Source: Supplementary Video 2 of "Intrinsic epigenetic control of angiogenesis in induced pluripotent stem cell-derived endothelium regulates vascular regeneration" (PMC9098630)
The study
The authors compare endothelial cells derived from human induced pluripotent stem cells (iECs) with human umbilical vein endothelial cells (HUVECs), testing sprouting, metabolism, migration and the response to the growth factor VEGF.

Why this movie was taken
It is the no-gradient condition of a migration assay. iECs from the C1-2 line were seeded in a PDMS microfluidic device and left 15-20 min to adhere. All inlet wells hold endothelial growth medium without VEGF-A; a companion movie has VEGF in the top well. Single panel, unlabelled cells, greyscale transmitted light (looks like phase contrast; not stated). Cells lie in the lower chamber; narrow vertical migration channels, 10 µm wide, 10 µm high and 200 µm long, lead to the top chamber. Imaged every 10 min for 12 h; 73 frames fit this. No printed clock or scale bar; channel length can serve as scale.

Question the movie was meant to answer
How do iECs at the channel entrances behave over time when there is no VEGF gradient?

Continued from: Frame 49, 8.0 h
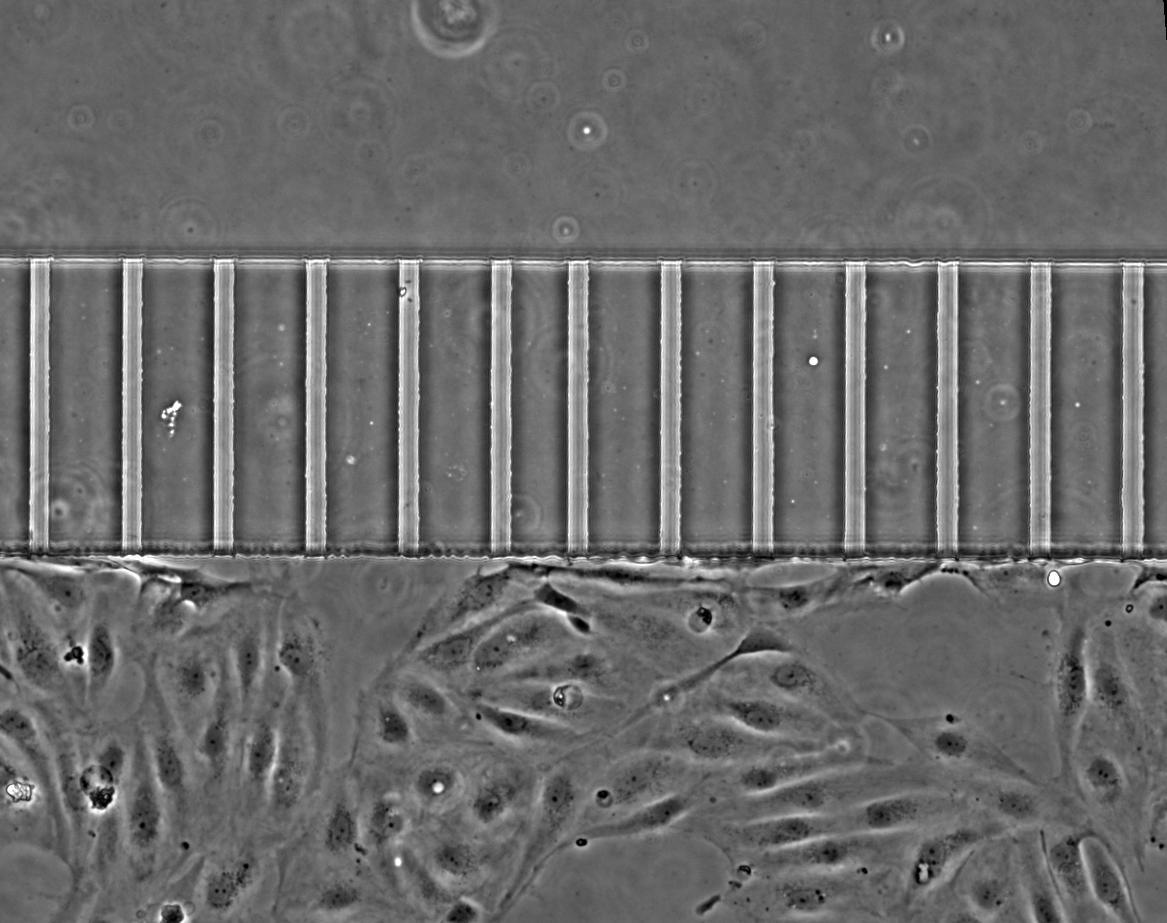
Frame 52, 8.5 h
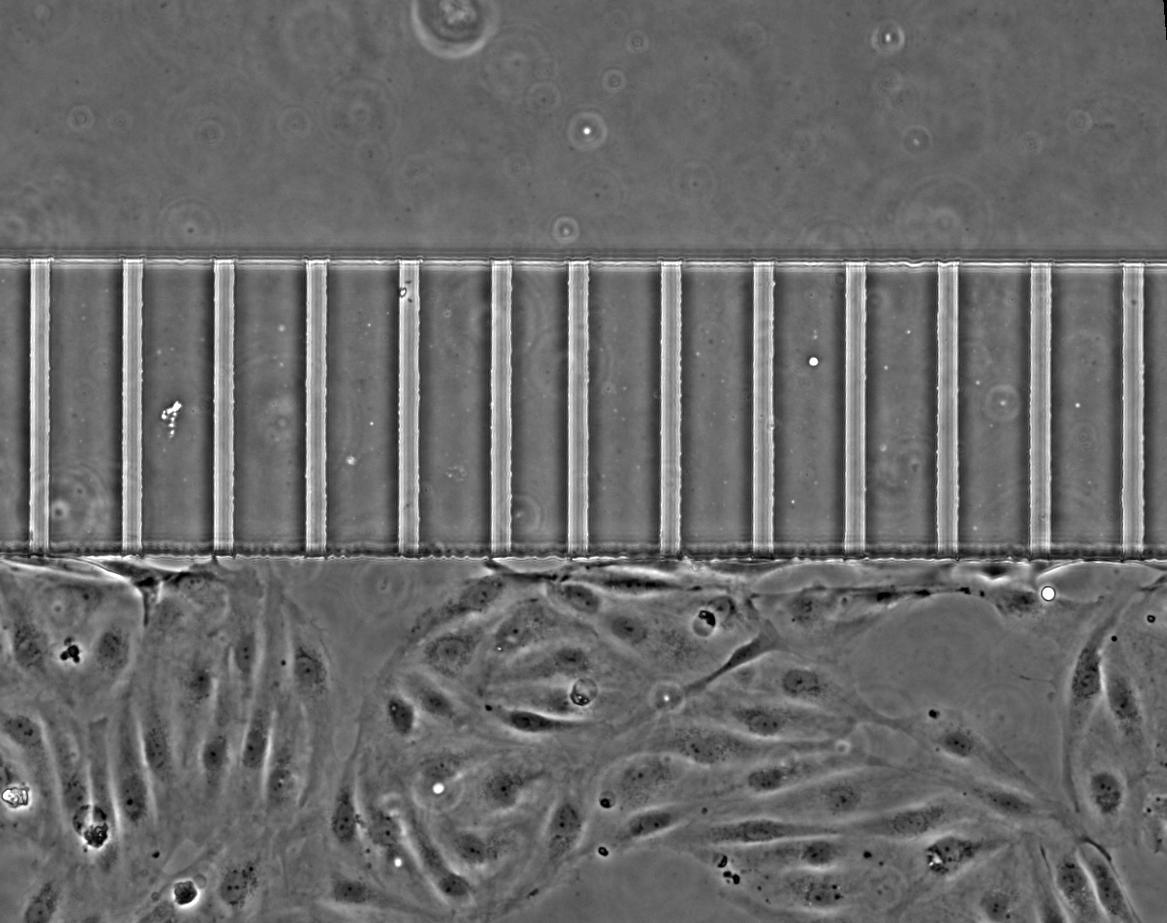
The left-hand group is sealing gaps behind the barrier rather than entering channels. The cell recently detached from the fourth channel fans out a broad lamella by 8.2 h, so losing that foothold did not stop its protrusive activity. Spreading margins narrow the space between left and middle groups from the rear, while a hole inside the left group closes by 8.5 h. Actin-driven spreading into free space could achieve both without VEGF.

Below the seventh channel, two neighbouring cells that had drawn up into dark, bright-edged bodies flatten together by 8.3 h, each with its own nucleus. They were already separate, nucleated cells before they contracted, so this is shared contraction and relaxation rather than division; they were probably loaded by the same contact.

Along the right-hand wall, cells extend in a taut chain toward the twelfth channel. The opposing leader loses its wall foot by 8.3 h, and its edge bows back, consistent with tension releasing adhesions; by 8.5 h the chain's last cell spreads out to meet it below the wall. At the third channel, a small tip touches the mouth, but no channel is clearly occupied.

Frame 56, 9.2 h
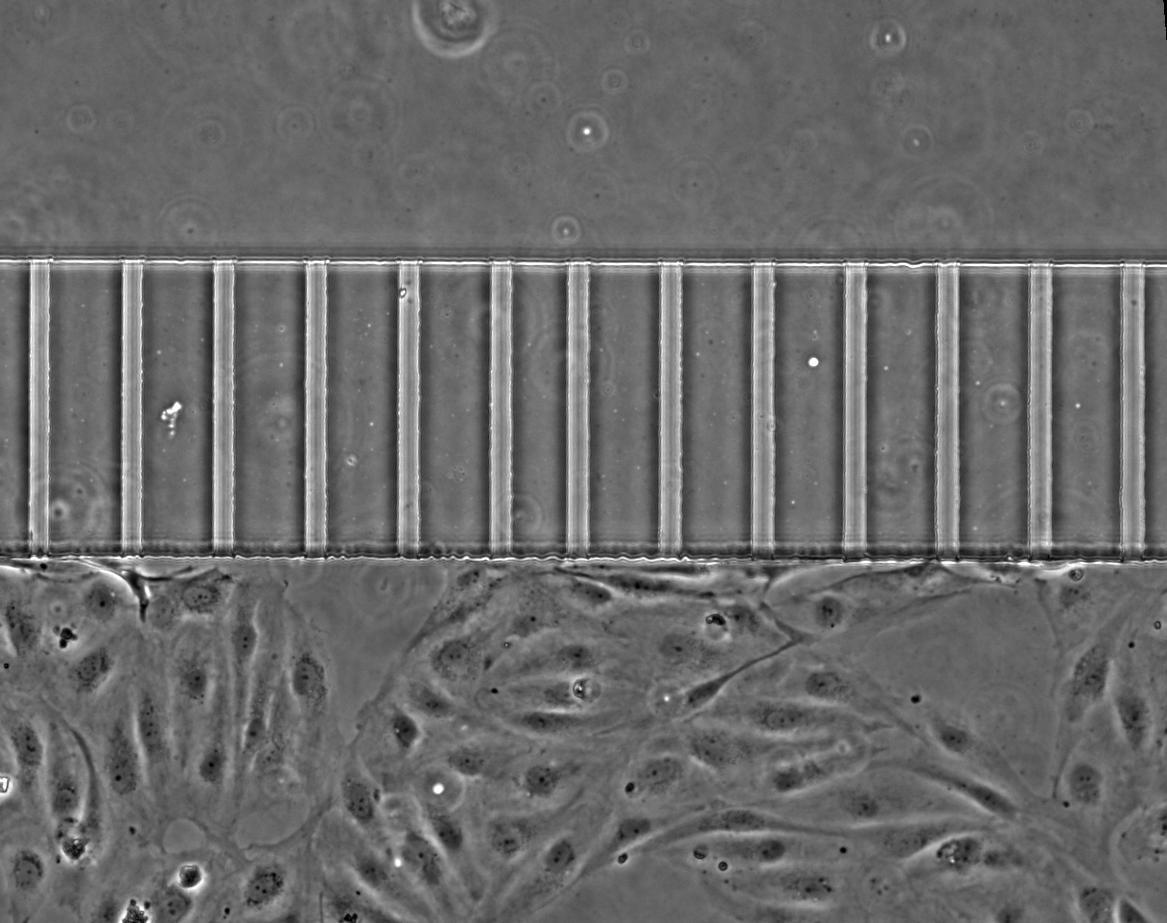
The cells keep closing ground on the lower-chamber floor, still without entering a channel. The left and middle groups meet farther up the gap between them, shrinking it to a wedge below the fourth and fifth channels, and the middle group spreads along the wall from the sixth toward the fifth. Actin-driven spreading into free space and wall contact could explain this without VEGF. Behind that junction, one rounded opening appears from 8.7 h and a second is clear by 9.2 h, so the sheet is probably still under tension where cell-cell contacts are weak.

At the third channel, the small tip slips back within 10 minutes, another brief probe. On the right, the taut chain's end cell crosses over to the opposite group: its nucleus moves roughly 40 µm along the wall from 8.5 h, while behind it a smooth, concave edge opens toward the chain. It flattens as it joins, and the small gap at the wall ahead of it closes by 8.8 h. The spindle below the ninth thins into a branched, stretched tether, consistent with load borne by few adhesions. Death also continues, because a fragmented, grape-like body comes into view at the lower margin.

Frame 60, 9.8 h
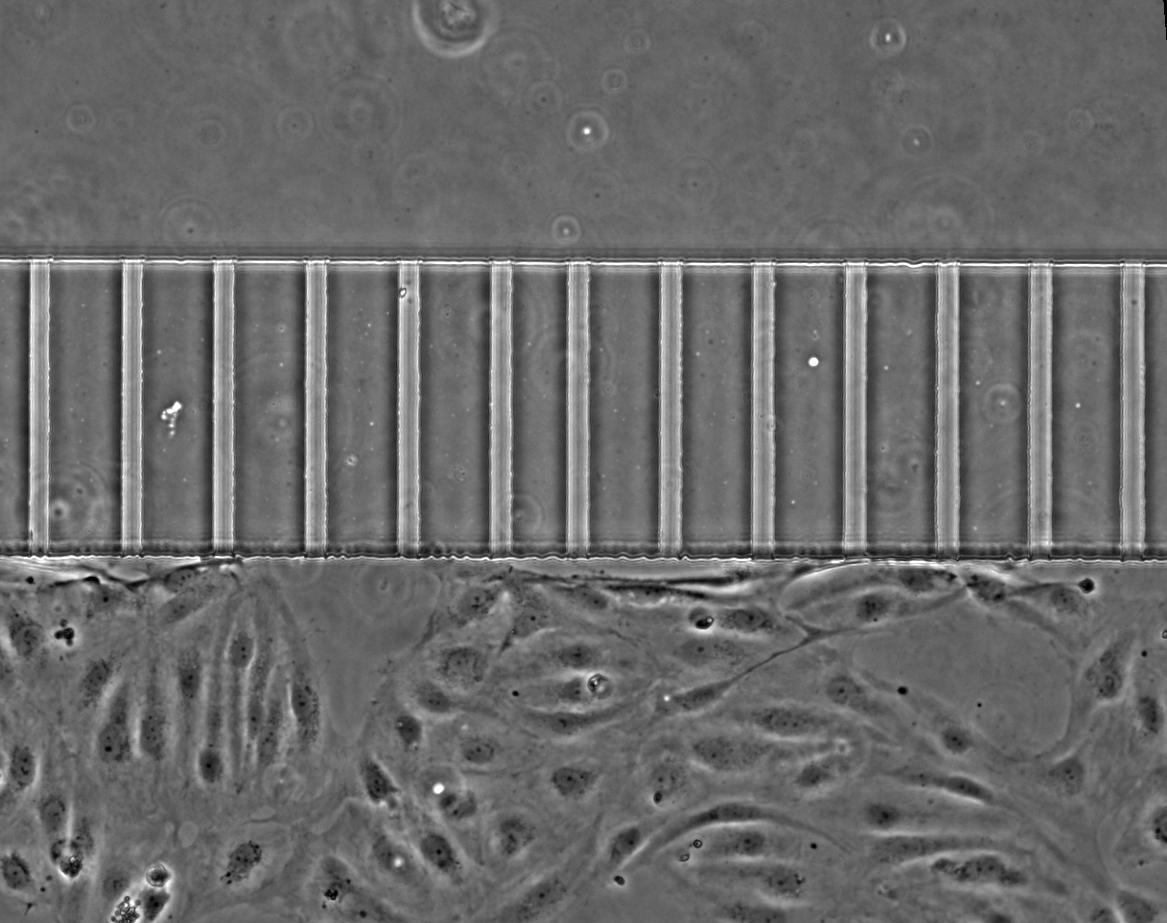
The cells are turning loose groups into a more continuous sheet. The two openings behind the left-middle junction close almost completely: by 9.5 h a thin strand divides the smaller one, and by 9.8 h lamellae cover nearly all of both. So tension did not keep these weak spots open, and probably actin-driven spreading and renewed cell-cell contact sealed them.

At the left-hand wall, the dark cell near the second channel draws up its dangling end and extends along the barrier, reaching the third channel's mouth by 9.7 h. The spindles behind converge toward this contact, probably sharing its load, while the bare wedge beside it persists.

On the right, one nucleus advances about 30 µm along the wall, and by 9.8 h cell bodies line it from the ninth to the twelfth channel. The bare area behind them becomes rounded and ringed by cells, as tension around a free edge would produce. The tether below the ninth holds. Wall contact still carries cells across the openings; none clearly enters.

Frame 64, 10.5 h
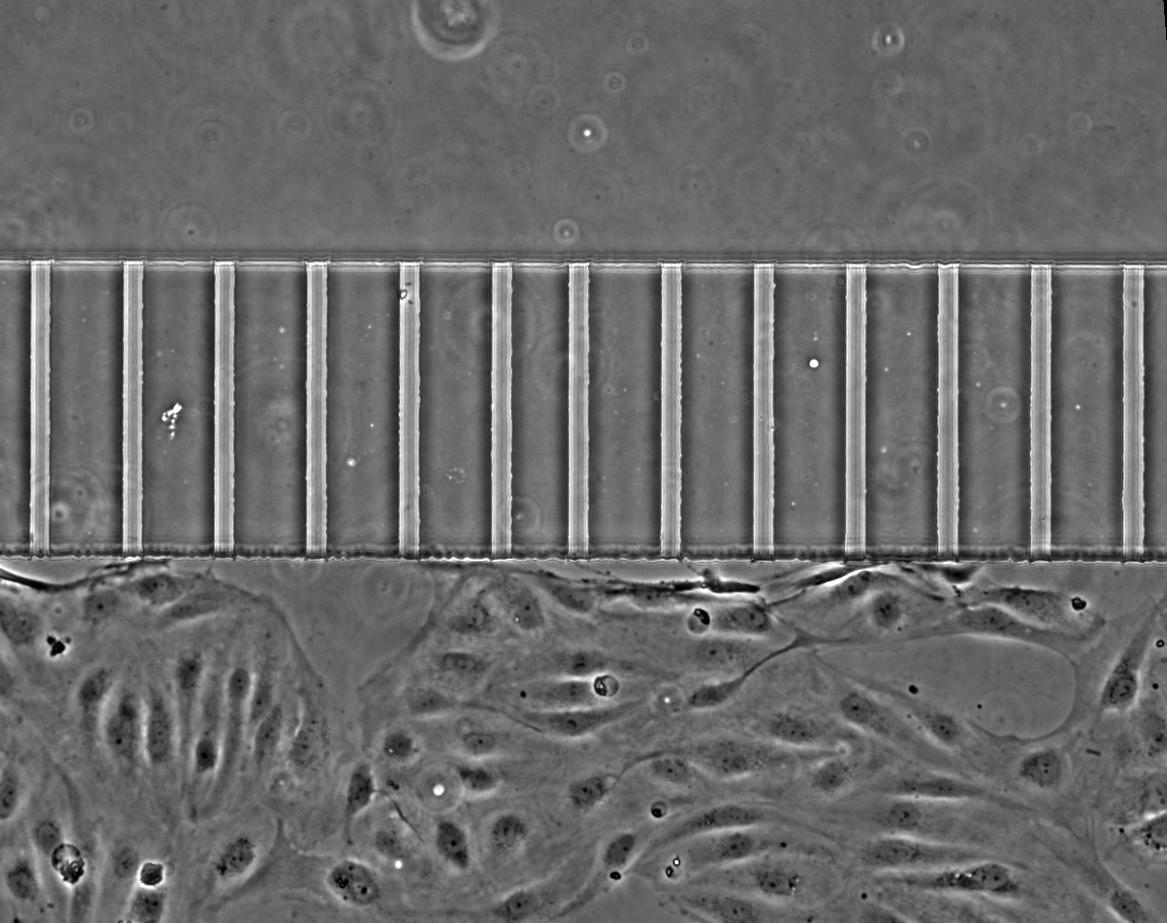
The left-hand group loses its anchor at the third channel and rounds off. The wall cell's dark contact shrinks by 10.0 h and is gone by 10.2 h. As it goes, its nucleus settles into a flatter cell and the group's pointed front becomes a smooth arc, as expected when actomyosin tension outpulls wall adhesions and spreads along a free edge. A separate dark process hangs loose near the second channel, then lies back along the wall by 10.5 h, so contact there is re-established quickly. The middle group meanwhile spreads a lamella toward the fifth channel, partly offsetting the ground lost.

Below the wedge, a cell contracts by 10.0 h and then trails a thin, kinked strand, consistent with rear retraction. On the right, cells along the wall flatten down into the ringed bare area and narrow it, while the tether still holds; spreading into free space, purse-string tension or both could contribute. Near the eighth channel, the wall strand bunches into a thick, bright-edged clump, probably contracting. No cell clearly enters a channel.

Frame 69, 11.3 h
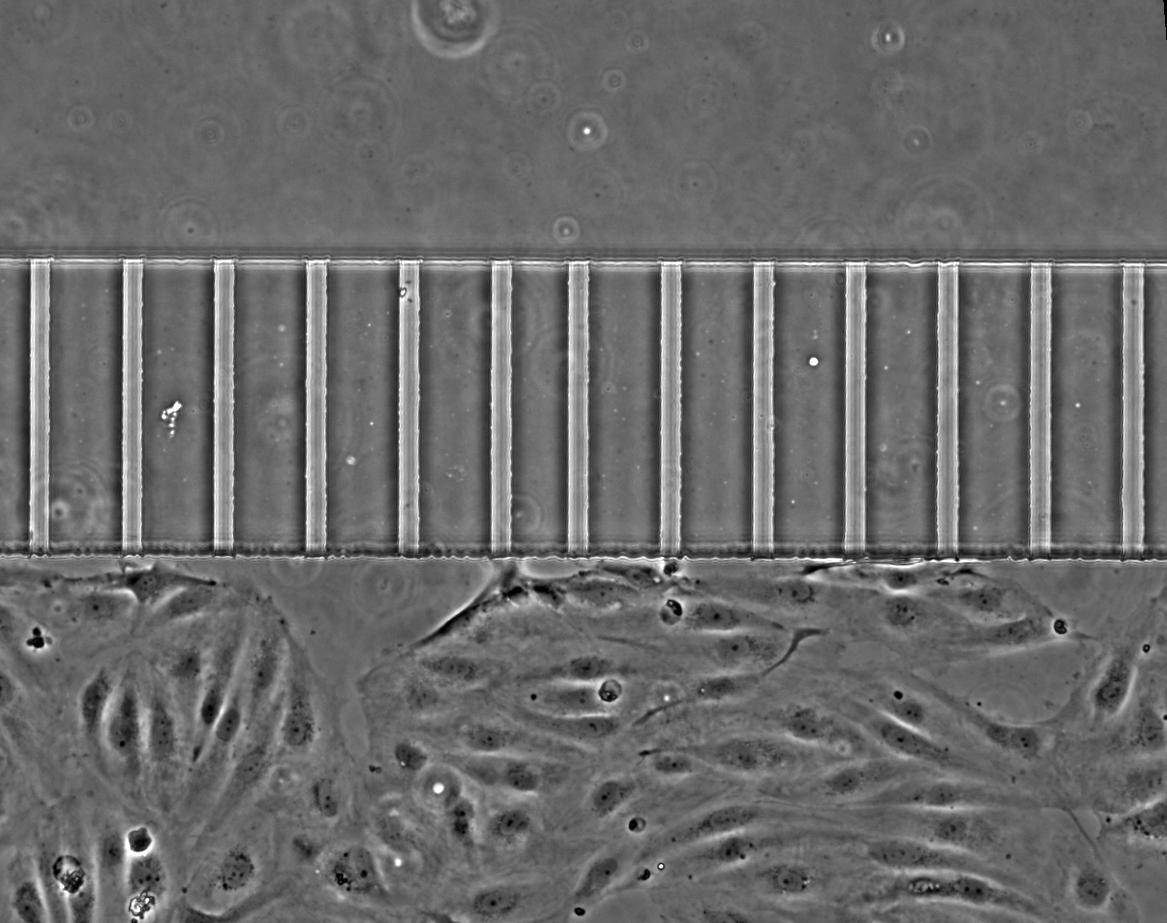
The middle group loses the ground it had just gained at the wall. Its lamella holds near the fifth channel through 11.2 h, but by 11.3 h its edge has recoiled to the sixth, leaving a dark, thickened margin slanting down from there. The cells near the sixth had already begun to crumple, so actomyosin tension probably built up before the wall adhesions failed together. The wedge between the left and middle groups widens at the barrier.

Farther along, the strand linking wall cells at the eighth and ninth channels thins and parts by 10.8 h. Its left part shortens and lies closer to the wall by 11.3 h, leaving a dark clump outside the eighth channel that does not enter.

The cells around the right-hand bare area spread into it, reducing it to a smaller opening. The tether lies largely over covered ground, favouring lamellar spreading over purse-string closure alone. At the second channel, a cell body gathers around its wall contact, with a process toward the third. No channel is clearly occupied.

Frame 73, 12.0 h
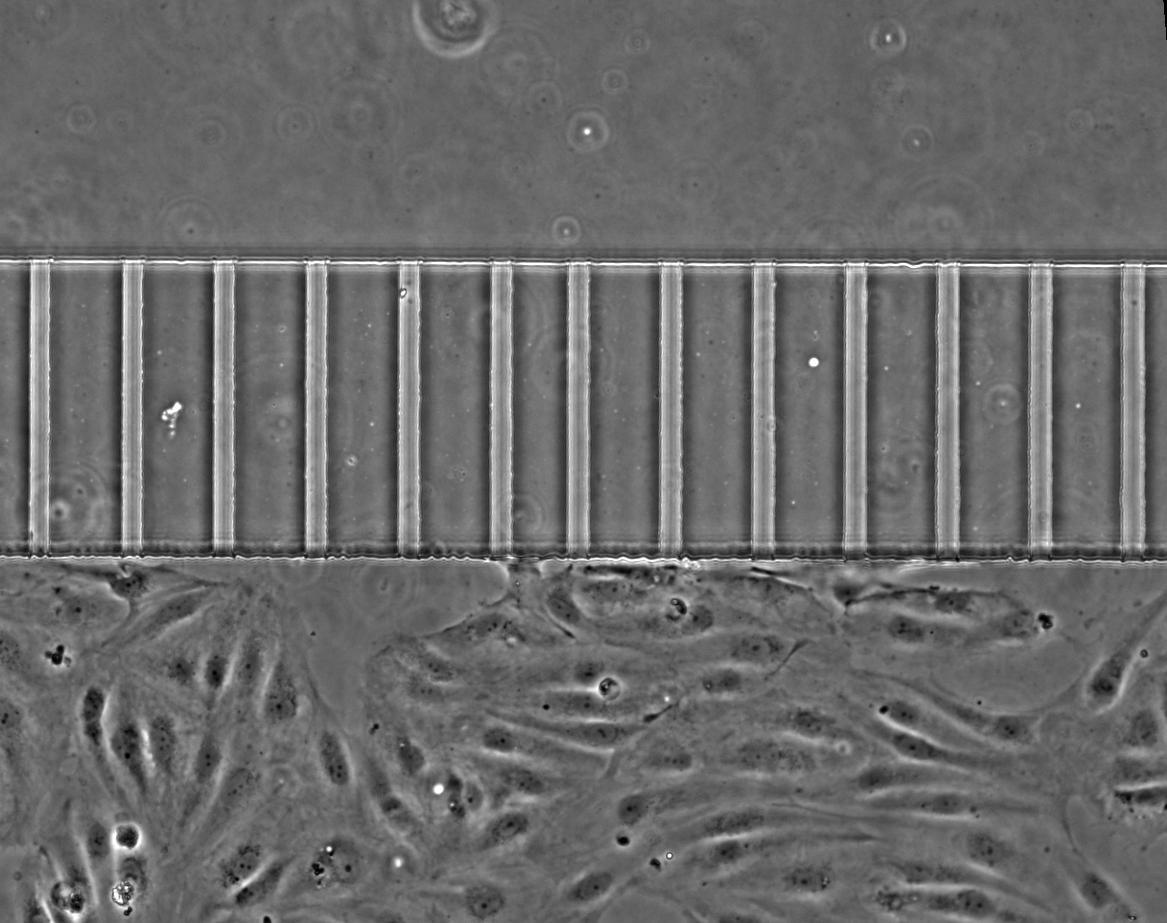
The middle group relaxes from its recoil but stays pinned to the wall by a narrowing foot. Its dark, thickened margin spreads between 11.5 and 12.0 h into flat cells with visible nuclei, while the contact at the sixth channel thins to a stalk between concave edges. The contracted cells are probably regaining spread area while tension concentrates on the few adhesions left. At the base of the wedge, a cell elongates and its nucleus moves roughly 25 µm toward the barrier, suggesting migration into free space.

On the right, the fine link across the bare area is no longer clear by 12.0 h, so that space opens toward the wall. The tether thins but persists, and a wall cell near the tenth channel hangs lower.

After 12 h no cell body has clearly entered a channel. Without a VEGF gradient these cells probed, divided and closed some gaps, but channel entry did not follow; only the companion movie can test whether VEGF changes that.

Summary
Endothelial cells move by extending actin-driven protrusions, anchoring them through integrins and pulling with actomyosin. Without a VEGF-A gradient, these cells showed all the outward signs of that cycle, but no cell body clearly entered a channel.

From 0 to 3.7 h, wall cells repeatedly probed the channels. The longest processes reached roughly 40 µm, in the ninth channel at 2.7-3.0 h and in the eleventh by 3.5 h; the eleventh's lasted nearly an hour before it was lost by 3.7 h. From about 4 h probing became rare, as cells elongated, pulled on one another and spread along the wall. Wall contacts often failed abruptly (5.2, 8.0, 10.2 and 11.3 h), probably when shared tension exceeded adhesion strength.

Some cells blebbed and broke down, probably by apoptosis, with collapses from 1.3-1.8 h and further ones at 3.5 and 5.7 h, while at least one cell divided at 7.3 h. Spreading closed several holes between 8.5 and 9.8 h, so loose groups became a more continuous sheet, still with bare areas at the wall at 12.0 h.

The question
Without a gradient, iECs at the entrances probe but do not commit. Early processes enter several channels (0.0 h; fifth channel at 2.3 and 2.7-2.8 h; ninth through 3.0 h; eleventh through 3.5 h), then withdraw without the cell body following. Later contacts are brief or stop at the mouth (fourth channel, 5.7-7.8 h; third, 8.5 h), and the channels look empty at 12.0 h.

The movie answers this clearly for cell-body entry in this field, but only partly for fine probing, because bright channel edges could hide thin protrusions. In the companion movie with VEGF, imaged the same way, cell bodies are plain inside several channels and some reach the far end, so bodies would not have been missed here. That contrast fits a VEGF effect, but some companion channels already hold cells in the first frame, so the two fields did not start alike; replicates are needed.

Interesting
1. Deep probing fades as cells join into a sheet (before 3.7 h versus after). Cell-cell adhesion may restrain protrusion, or wall cells may be pulled back by followers. The timing is clear, the cause uncertain. Test by varying seeding density, blocking VE-cadherin and imaging labelled actin.

2. Broad, irregularly oriented cells at 0.0 h become locally parallel spindles by 5.7 h and remain so at 12.0 h, steep in the left group and mostly along the wall in the middle. Local alignment at least doubles over this time, and it also rises in the companion VEGF movie, so it does not depend on lacking a gradient. Crowding, shared tension or a change of endothelial state could explain it. I am confident of the alignment, not the cause. Test with ROCK inhibition, and staining VE-cadherin and mesenchymal markers.

3. Wall contacts form slowly but often fail within one 10-minute step, sometimes with edges recoiling. Collective tension may limit entry. I am moderately sure of tension, less of its role. Test with laser ablation, traction microscopy, mild myosin inhibition or stronger matrix coating.

